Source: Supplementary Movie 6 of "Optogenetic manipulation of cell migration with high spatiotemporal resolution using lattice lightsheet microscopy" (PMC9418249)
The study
The authors add a steerable blue activation beam to a lattice lightsheet microscope, so that light-sensitive proteins can be switched on in chosen parts of a cultured human cell (U2OS, osteosarcoma) while the cell is filmed in 3D.

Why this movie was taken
It tests local activation within one cell. The cell expresses CRY2-mCherry-iSH, which carries a PI3K-binding fragment, and CIBN anchored to the plasma membrane; CRY2 binds CIBN in blue light. Red should be the CRY2-mCherry fusion. Each frame is a maximum projection of a 3D stack, 3 s apart. Activation (488 nm) starts at stack 30; two regions about 15 µm apart are lit in turn. After a 30 min rest, filming restarts at stack 102 and the whole cell is lit. Labels give the activation step, stack and time. The legend says cyan marks the activation site; the green lines across the late frame probably mark whole-field activation. The green spots are not explained. No scale bar is visible.

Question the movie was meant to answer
How do the cell's shape and red signal behave, and where, before, during and after each activation?

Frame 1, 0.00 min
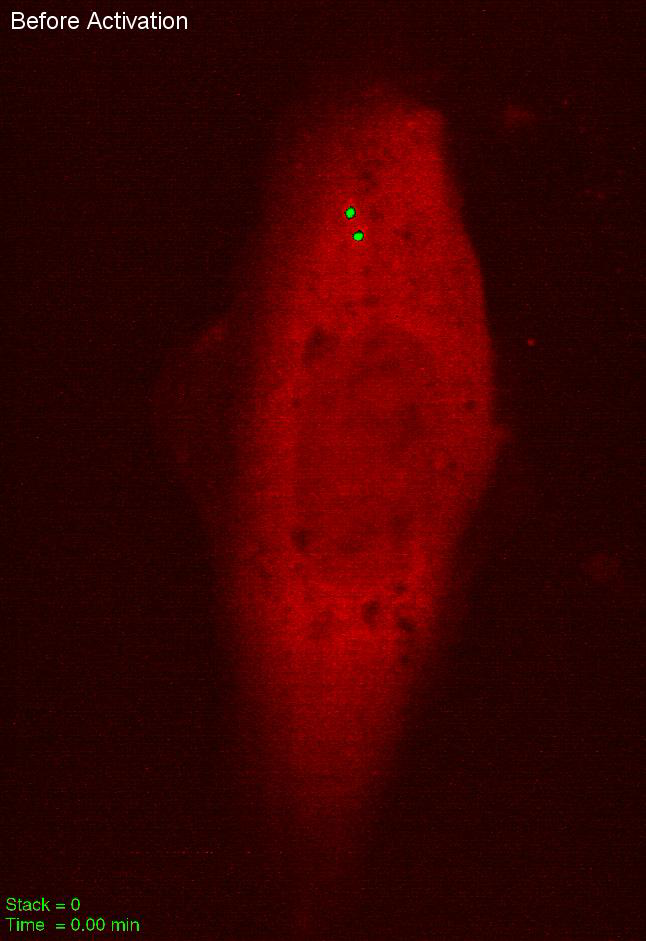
This U2OS cell carries a light-operated switch for PI3K signalling. In the dark, CRY2-mCherry-iSH should diffuse through the cytosol, its iSH fragment holding the cell's own PI3K catalytic subunit away from its lipid substrate. Blue light lets CRY2 bind CIBN at the plasma membrane, bringing PI3K to PIP2, which it converts to PIP3. In other cells, PIP3 promotes Rac activation and branched actin assembly, pushing out lamellipodia and ruffles. Lighting two places in turn asks whether recruitment and protrusion stay local or spread as complexes and lipids diffuse.

The cell is now at its unstimulated baseline. The fusion fills the spindle-shaped body diffusely, with no bright patch or continuous rim to suggest recruitment, although a maximum projection could hide a weak membrane pool. The central oval, probably the nucleus, is only modestly dimmer, partly because cytoplasm above or below it contributes to the projection. Small dark gaps are probably vesicles or other organelles that exclude the protein. The flanks are mostly smooth, and a faint, thin skirt extends from one side beside the nucleus, probably a flat lamella holding little cytosol. No ruffling is evident, but a single frame cannot show whether the edges are moving.

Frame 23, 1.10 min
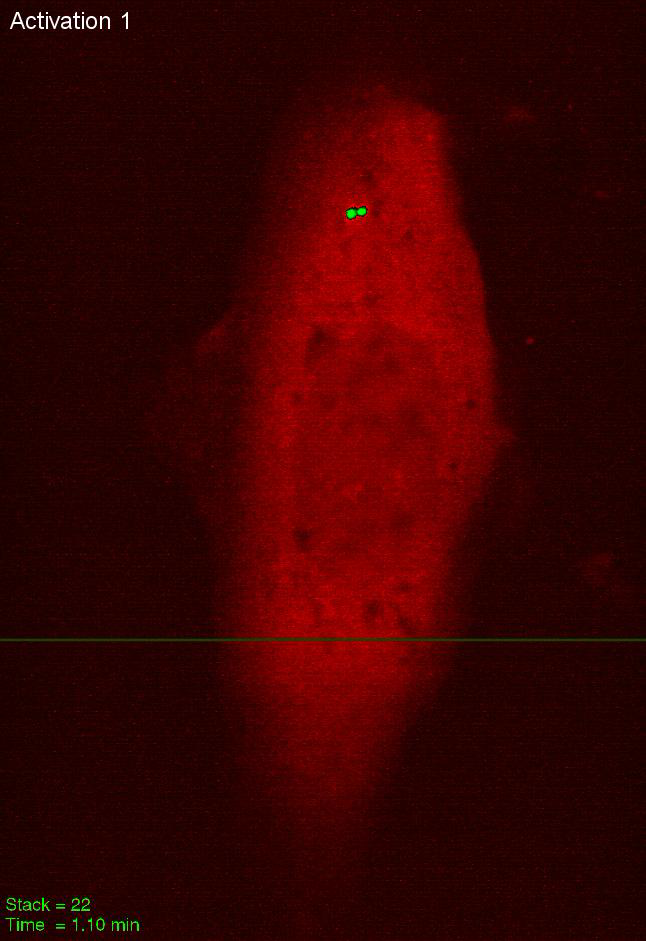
The cell stayed quiet through the dark baseline and is now in its third lit stack. Over a minute without blue light the CRY2 fusion remained diffuse and equally bright and the flanks held their outline, so imaging mCherry neither tripped the switch nor visibly bleached the pool. Small dark gaps, probably organelles, shifted slightly as in ordinary traffic, and the thin lamella stayed faint.

The Activation 1 label and the line just beyond the nucleus, which probably marks the lit region, first appeared at stack 20 (1.00 min), earlier than the stated stack 30. The first lit stack looked unchanged; now, about 6 s later, the thin flanks at the line have brightened and the cell looks broader there, while the thick body at the line is no brighter. Activation light exciting mCherry should brighten everything at once, so the delay and the flank-only gain favour early CRY2–CIBN binding, which loads fusion onto thin margins that held little cytosol. A similar CRY2–iSH switch moves to the membrane with a half-time near 7 s in HEK293 cells (PMC3737352). No ruffle or protrusion is evident yet; that would require PIP3 production and actin assembly after recruitment.

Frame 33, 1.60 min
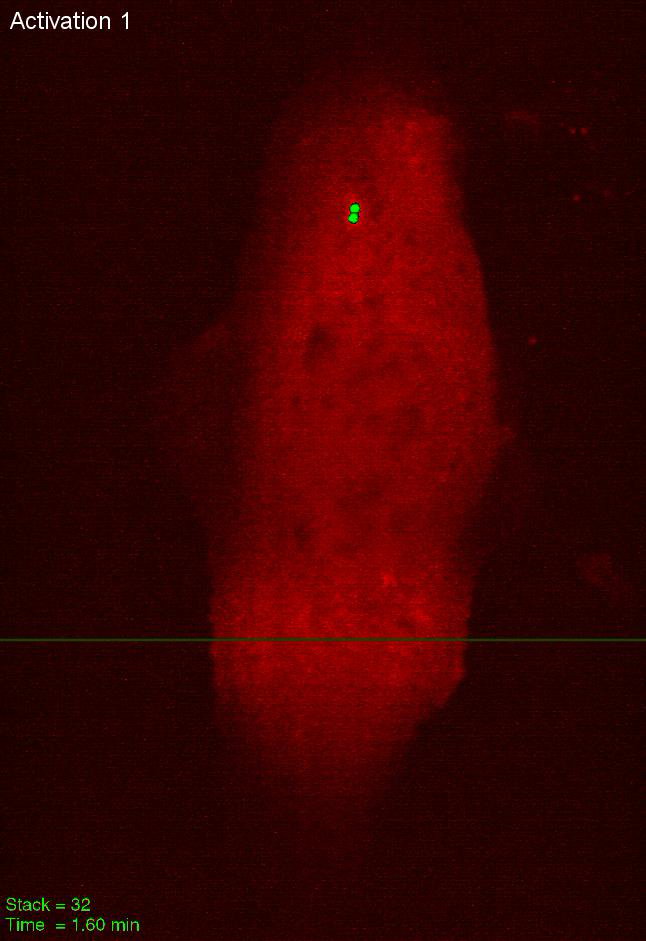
The cell is pulling PI3K-binding fusion onto its membrane around the lit site. Within about 10 s the flanks there looked wider, and they then sharpened into distinct edges while organelle gaps nearby filled in. The flanks gain steadily but the thick body at the line does not brighten, which favours redistribution by CRY2–CIBN recruitment over added activation light. Most of the early widening is probably membrane-bound fusion revealing thin margins that held too little cytosol to show, rather than new protrusion.

The enriched zone is about 5 µm long and reaches well beyond the line on both sides, farther toward the nearer tip, as expected if activated CRY2 or bound complexes diffuse, or if blue light scatters. The surrounding cytosol gives up the fusion: the nearer tip loses about a third of its signal and the cytoplasm flanking the nucleus about a quarter to a third, so the nuclear outline fades, while the far end loses only a few per cent. Loss graded with distance from the light, after a baseline without bleaching, points to a local membrane sink fed by diffusion. Late in the interval, small bright patches appear beside the lit zone and one flank becomes angular. These could be early PIP3-driven ruffles, although CRY2 clusters or folded membrane would look similar. The opposite end shows no clear protrusion.

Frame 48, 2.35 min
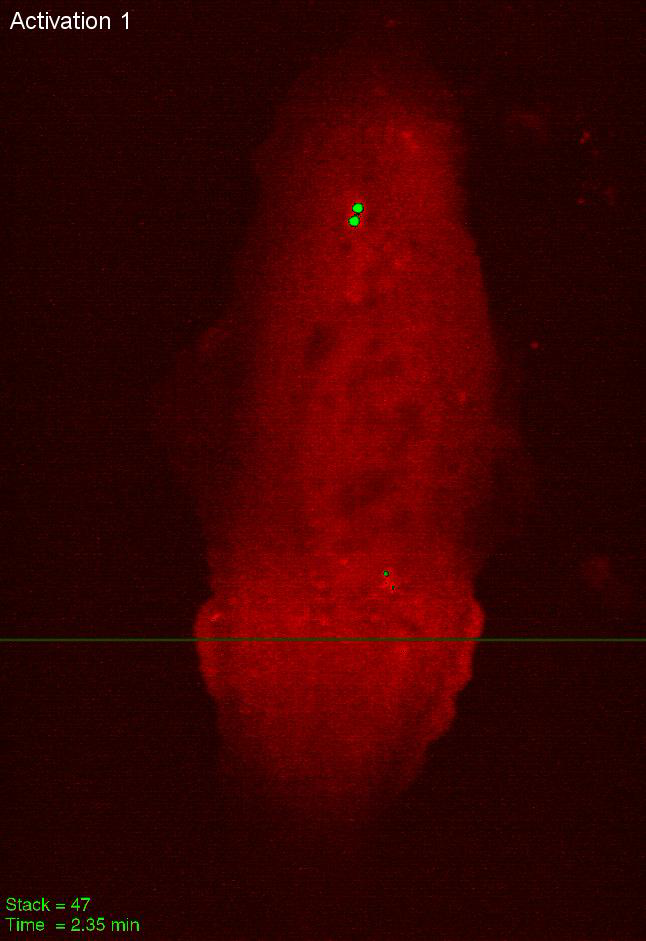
The cell has moved from recruitment to local shape change: both flanks now bulge out at the lit site. They barely advanced until about 2.0 min, then grew into bright-edged lobes with an abrupt shoulder on the nuclear side, and the margin toward the nearer tip became scalloped. This lag behind fusion enrichment fits PIP3 accumulating and then driving Rac-dependent actin assembly, though neither is labelled. Steady growth without visible retraction favours lamellipodia or ruffles over blebs. The bright edges may be folded or edge-on membrane carrying bound fusion.

Protrusion is more confined than recruitment, perhaps because PIP3 is degraded as it spreads or actin needs a threshold dose. The flanks beside the nucleus stay smooth; the far end shows slightly more of its faint margin but no comparable lobe.

One bright patch beside the lit zone brightens almost in place, making a CRY2 cluster or loaded vesicle likelier than a ruffle. It now carries the unexplained spot overlay, which probably flags saturated pixels.

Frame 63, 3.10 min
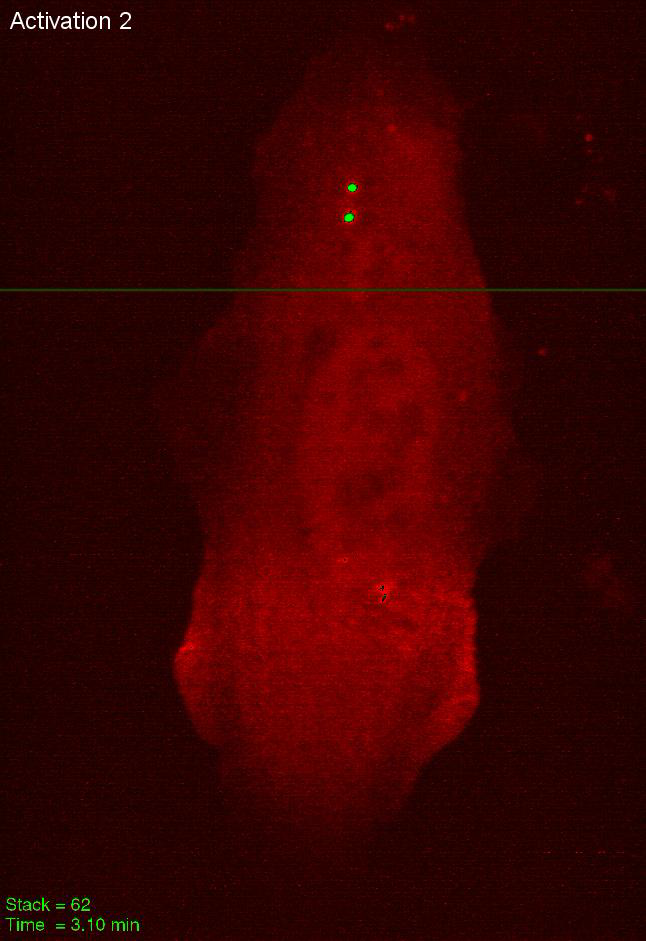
The cell keeps extending its first-site protrusions, but their most active edge is moving along the flanks toward the nearer tip. One lobe advances roughly 1 µm, taking the two lines as 15 µm apart, while its crest slides tipward. On the opposite flank, the margin at the line brightens at about 2.5 to 2.7 min, then flattens as a new bulge grows farther along. This looks like ruffling or folding followed by a laterally travelling lamellipodium; spreading PIP3 or self-propagating actin assembly could drive it. In neurons with a similar switch, lit protrusions also travel along the neurite (PMC3737352).

The nucleus now stands out as slightly brighter than the cytoplasm beside it. Probably, recruitment has drained the cytosolic fusion faster than the nuclear pool can leave, supporting the earlier depletion reading.

Light has just moved to the other side of the nucleus, where no lobe has formed. Between the first two stacks there, the first-site margins jump by up to 0.8 µm and the nuclear-side shoulder becomes a slope, as much change as about 20 s of earlier movement. Filming probably paused at the switch, so the clock may understate the time since the light moved. The first lobes remain, as expected if CRY2 complexes, PIP3 and actin outlast illumination.

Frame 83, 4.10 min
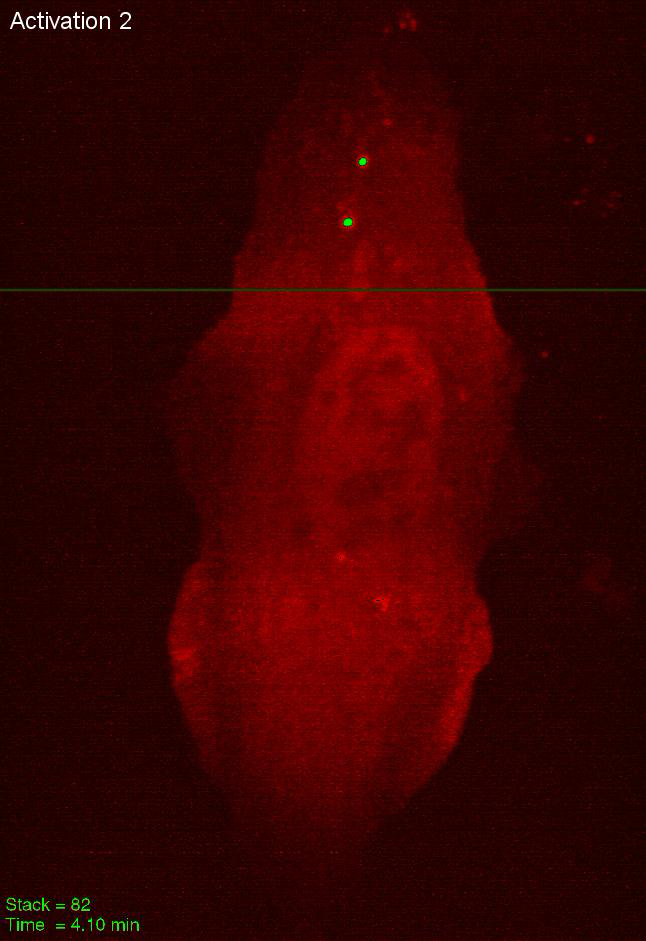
The cell is recruiting fusion at the second site without withdrawing its first response. Within about 10 s more of recorded light, the flanks beside the new line sharpened, then the neighbouring lamella's edge became clearer. The nearby tip dimmed and the nucleus stood out more, as expected if membrane binding drains cytosol on this side too. Loading is slower here: these flanks take about a minute to gain what the first-site flanks gained in roughly half that time. No comparable lobe has formed after a minute, but the first site also took nearly that long. Fusion still held at the first site may leave less to recruit; in HEK293 cells, a similar CRY2–iSH switch returns to the cytosol with a half-time near 5 min (PMC3737352).

The first-site lobes stay dynamic. One broadens in both directions along its flank; on the other, the tipward bulge flattens while a new one swells nearer the nucleus. The earlier tipward travel was therefore not sustained. Such turnover suggests protrusion and retraction, probably driven by lingering PIP3 and actin remodelling. One overlay-marked spot moves outward while its neighbour barely shifts, so it is probably a transported vesicle.

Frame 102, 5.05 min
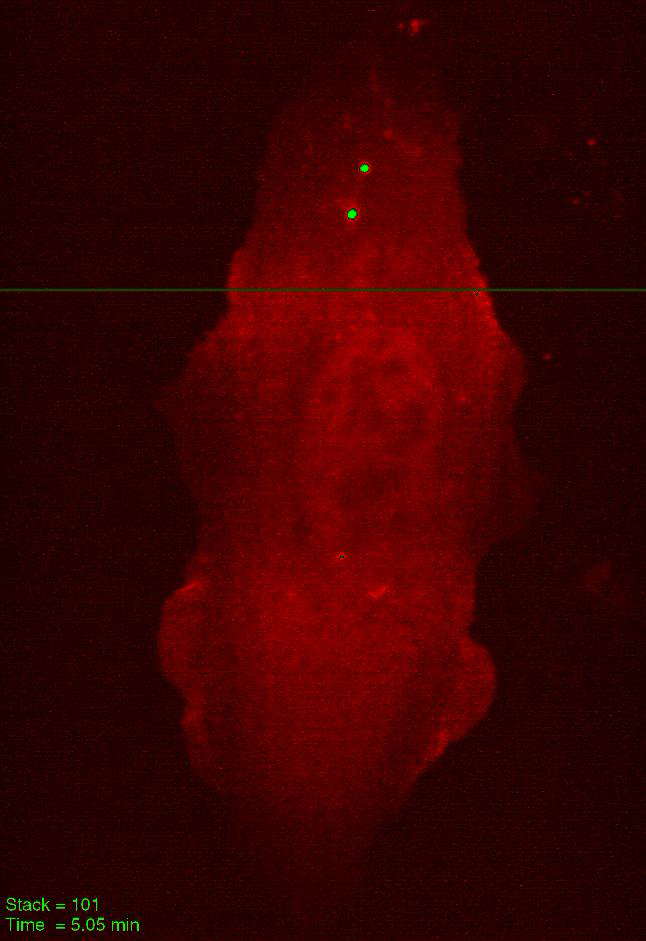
The cell now answers at the second site, but weakly: fusion keeps building on the flanks at the line through the whole interval, and in the last 20 to 30 s they become scalloped, with an outward shift of only about 0.2 µm. The nuclear outline fades again, probably because fusion gathering on membrane over and around the nucleus masks it. This is more than recruitment alone, yet much less than the first lobes, which advanced 1 to 2 µm; fusion and PI3K still held at the first site, or a stiffer cortex here, could explain the difference.

The first site keeps cycling long after its light moved away. On one flank, the nuclear-side lobe brightens, kinks and retracts by about 0.7 µm while a rounded lobe pushes out tipward by a similar amount; on the other, the lobe becomes compact nearer the nucleus, with a notch behind it. Opposite shifts argue against one spreading PIP3 front and favour local actin cycles, although such rounded lobes keep blebbing possible.

The larger bright patch there reshapes beside a dark crease into a short ridge, so I now favour a dorsal ruffle over a cluster or vesicle.

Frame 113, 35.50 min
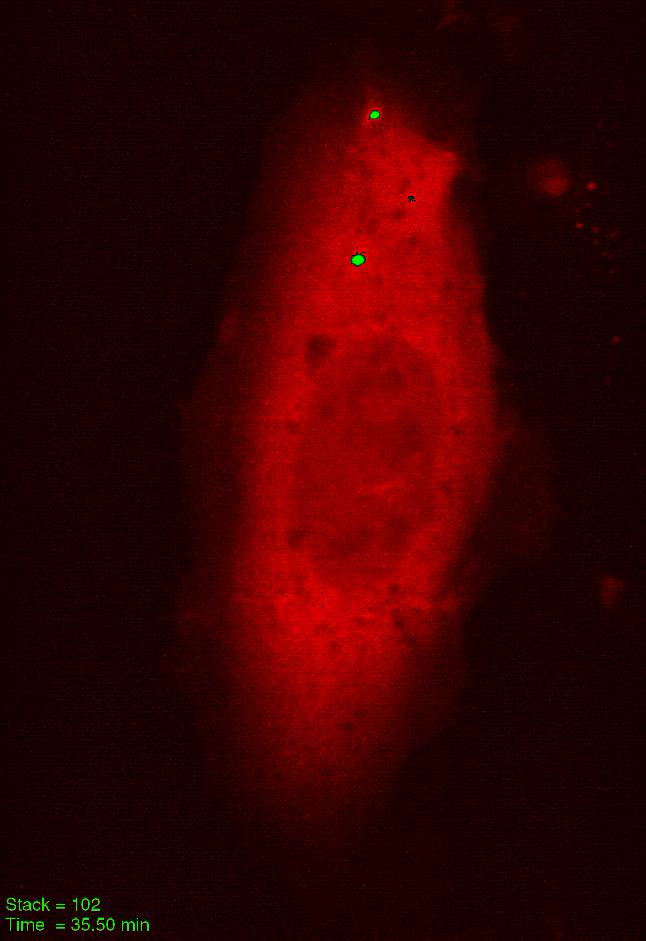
The cell has recovered its cytosolic fusion during its unfilmed half hour in the dark: the cytoplasm again outshines the nucleus, organelle gaps are distinct, and the bright rims and second-site scallops are gone. This is what CRY2 reversion and release from CIBN should produce. In HEK293 cells a similar CRY2–iSH switch returns with a half-time near 5 min (PMC3737352), so half an hour is ample, though the order of events was not seen.

Shape has reset less fully. On one flank the first-site lobe has withdrawn by about 1 µm to near its original margin. On the other, the margin still reaches almost as far as before the rest, now as a thin, dim sheet without a bright rim, so some spread area persists or re-formed. Beside the nucleus, the earlier lamella has drawn in, and the opposite side has spread into a broad, faint lamella. Cytoplasm near the second-site tip ends in a sharper, hooked corner; the large dark gap against the nucleus, probably a vacuole, was there from the start.

Nucleus and cytoplasm are both about twice as bright relative to background as at the beginning, so imaging settings probably changed, and brightness across the rest cannot measure bleaching. Two intense spots persist or recur, so they are probably lysosomes or aggregates rather than light-dependent clusters. No whole-cell recruitment is evident yet.

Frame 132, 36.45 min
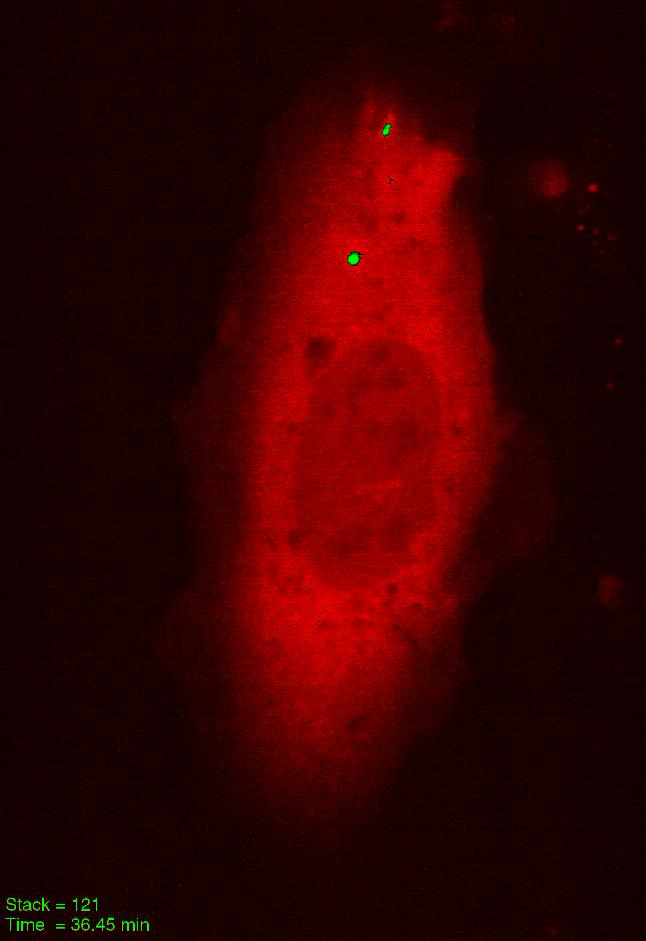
The cell stays in its reset, unrecruited state for this second dark baseline. Over nearly a minute the CRY2 fusion remains cytosolic: the nucleus stays dimmer than the cytoplasm, organelle gaps stay open and no enriched rim appears. No activation label is shown, so imaging mCherry again fails to trip the switch.

The margins are not idle, though. On the first-site side of the nucleus, one faint skirt gradually spreads outward into a rounded sheet without brightening as the recruited lobes did. This is probably a thin lamella driven by basal PI3K or Rac activity, or by adhesion signalling, so slow spreading alone will not prove a whole-cell light response.

The intense spot near the second-site tip moves toward the nucleus, reverses and finally elongates, while its partner barely shifts. Such reversals suggest a lysosome or endosome carried by opposing microtubule motors. A steady short streak over the nucleus may be a nuclear-envelope groove holding brighter cytoplasm.

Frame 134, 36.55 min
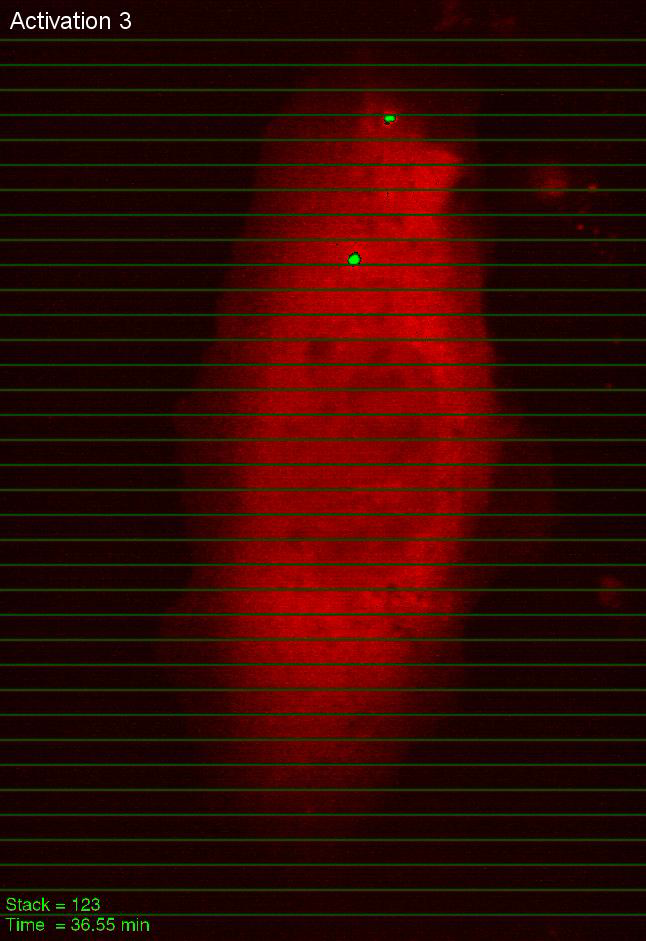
The cell has begun recruiting the CRY2 fusion along most of its length, within about 6 s of the whole-cell light coming on. The nuclear outline and the vacuole beside it soften in the first lit stack and fade further in the next. Organelle gaps fill in, the cytoplasm dims slightly, and thin margins on the flank opposite the broad lamella become clearer from the second-site shoulder to the first-site skirt. This stepwise change fits fusion leaving the cytosol for membrane above, below and around the cell. The line overlay and streaking reduce contrast, but the lines were already present in the first lit stack, so they do not readily explain the further change.

Recruitment now spans both earlier sites, so the switch evidently works again after its dark reset. The broad lamella beside the nucleus has brightened little. No margin has clearly advanced, as expected if PIP3 and actin lag behind recruitment. The spot near the second-site tip moves tipward again, consistent with continuing vesicle transport.

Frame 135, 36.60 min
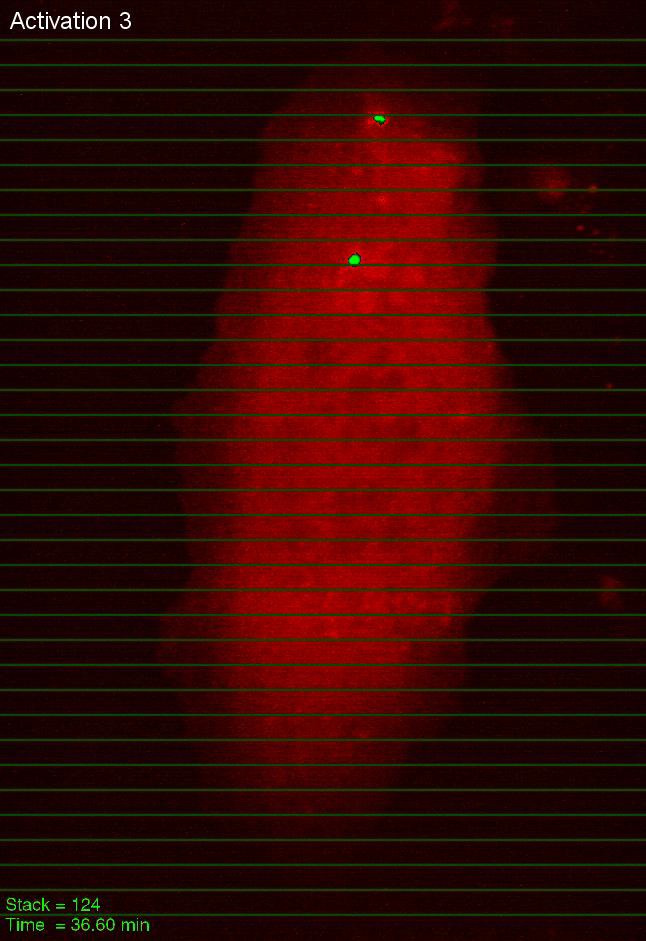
The cell moves about a third of the fusion it redistributes over the first 20 s in this one 3 s step, the sharpest change since whole-cell light began; roughly two thirds has now shifted. The bright cytoplasm near the second-site tip dims and loses its sharp corner, while a thin margin beyond it brightens. That corner was therefore the border of thick cytoplasm rather than the cell's edge. The broad lamella beside the nucleus, which had lagged, now shows a clearer outline, and the opposite flank sharpens too. Nucleus and vacuole nearly disappear into a more even signal, as expected when fluorescence follows membrane area more than cytosolic thickness. Half-completion within about 10 s is close to the 7 s half-time of a similar CRY2–iSH switch (PMC3737352).

Losses from thick regions alongside gains in thin ones favour redistribution over bleaching or added activation light. The newly visible margins probably existed already, since 3 s is short for so much new protrusion; no lobes or ruffles are evident. Faint dots near the second-site tip may be vesicles, membrane folds or CRY2 clusters. The intense spot there shifts sideways.

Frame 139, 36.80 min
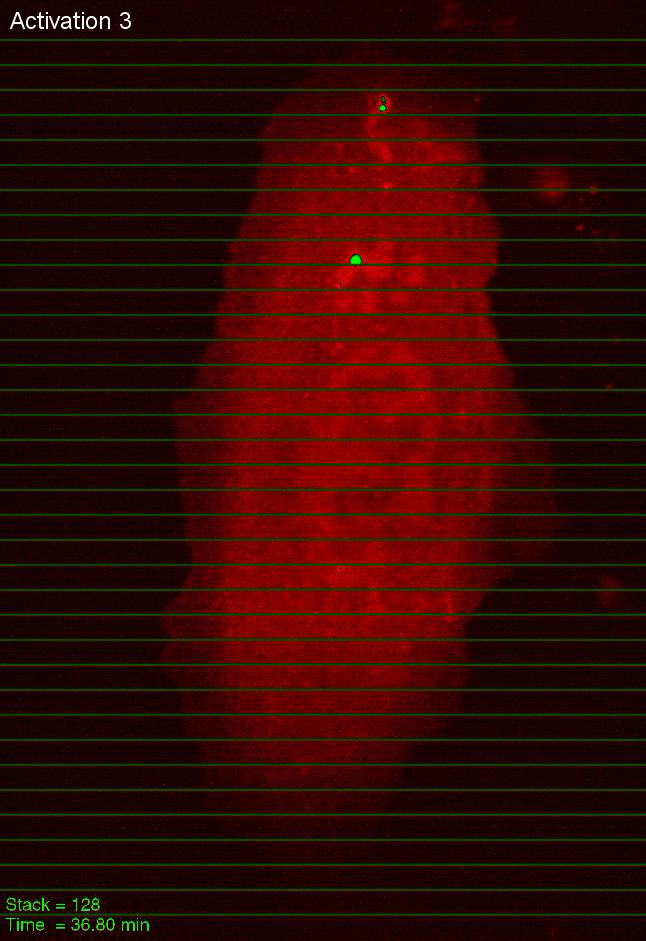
The cell is still loading the fusion onto its surface, now more slowly, and protrusion has barely begun. Over these 12 s the thick body dims a little more, while the flanks, the second-site tip and the broad lamella beside the nucleus gain crisper outlines with almost no advance. The margin beside the second site becomes slightly scalloped, and an existing lobe on the opposite flank, toward the first site, becomes more clearly notched. These may be the first edge ruffles, or existing contours revealed by bound fusion.

Part of the nuclear region reappears as a faintly brighter, ring-like patch. As after local activation, the surrounding cytosol has probably emptied faster than fusion can leave the nucleus, although membrane folds above it could contribute.

The spot near the second-site tip moves steadily tipward, and a thin bright strand behind it becomes distinct; a shorter streak lengthens beside its nearly fixed partner. Both could be membrane tubules or early dorsal folds carrying bound fusion.

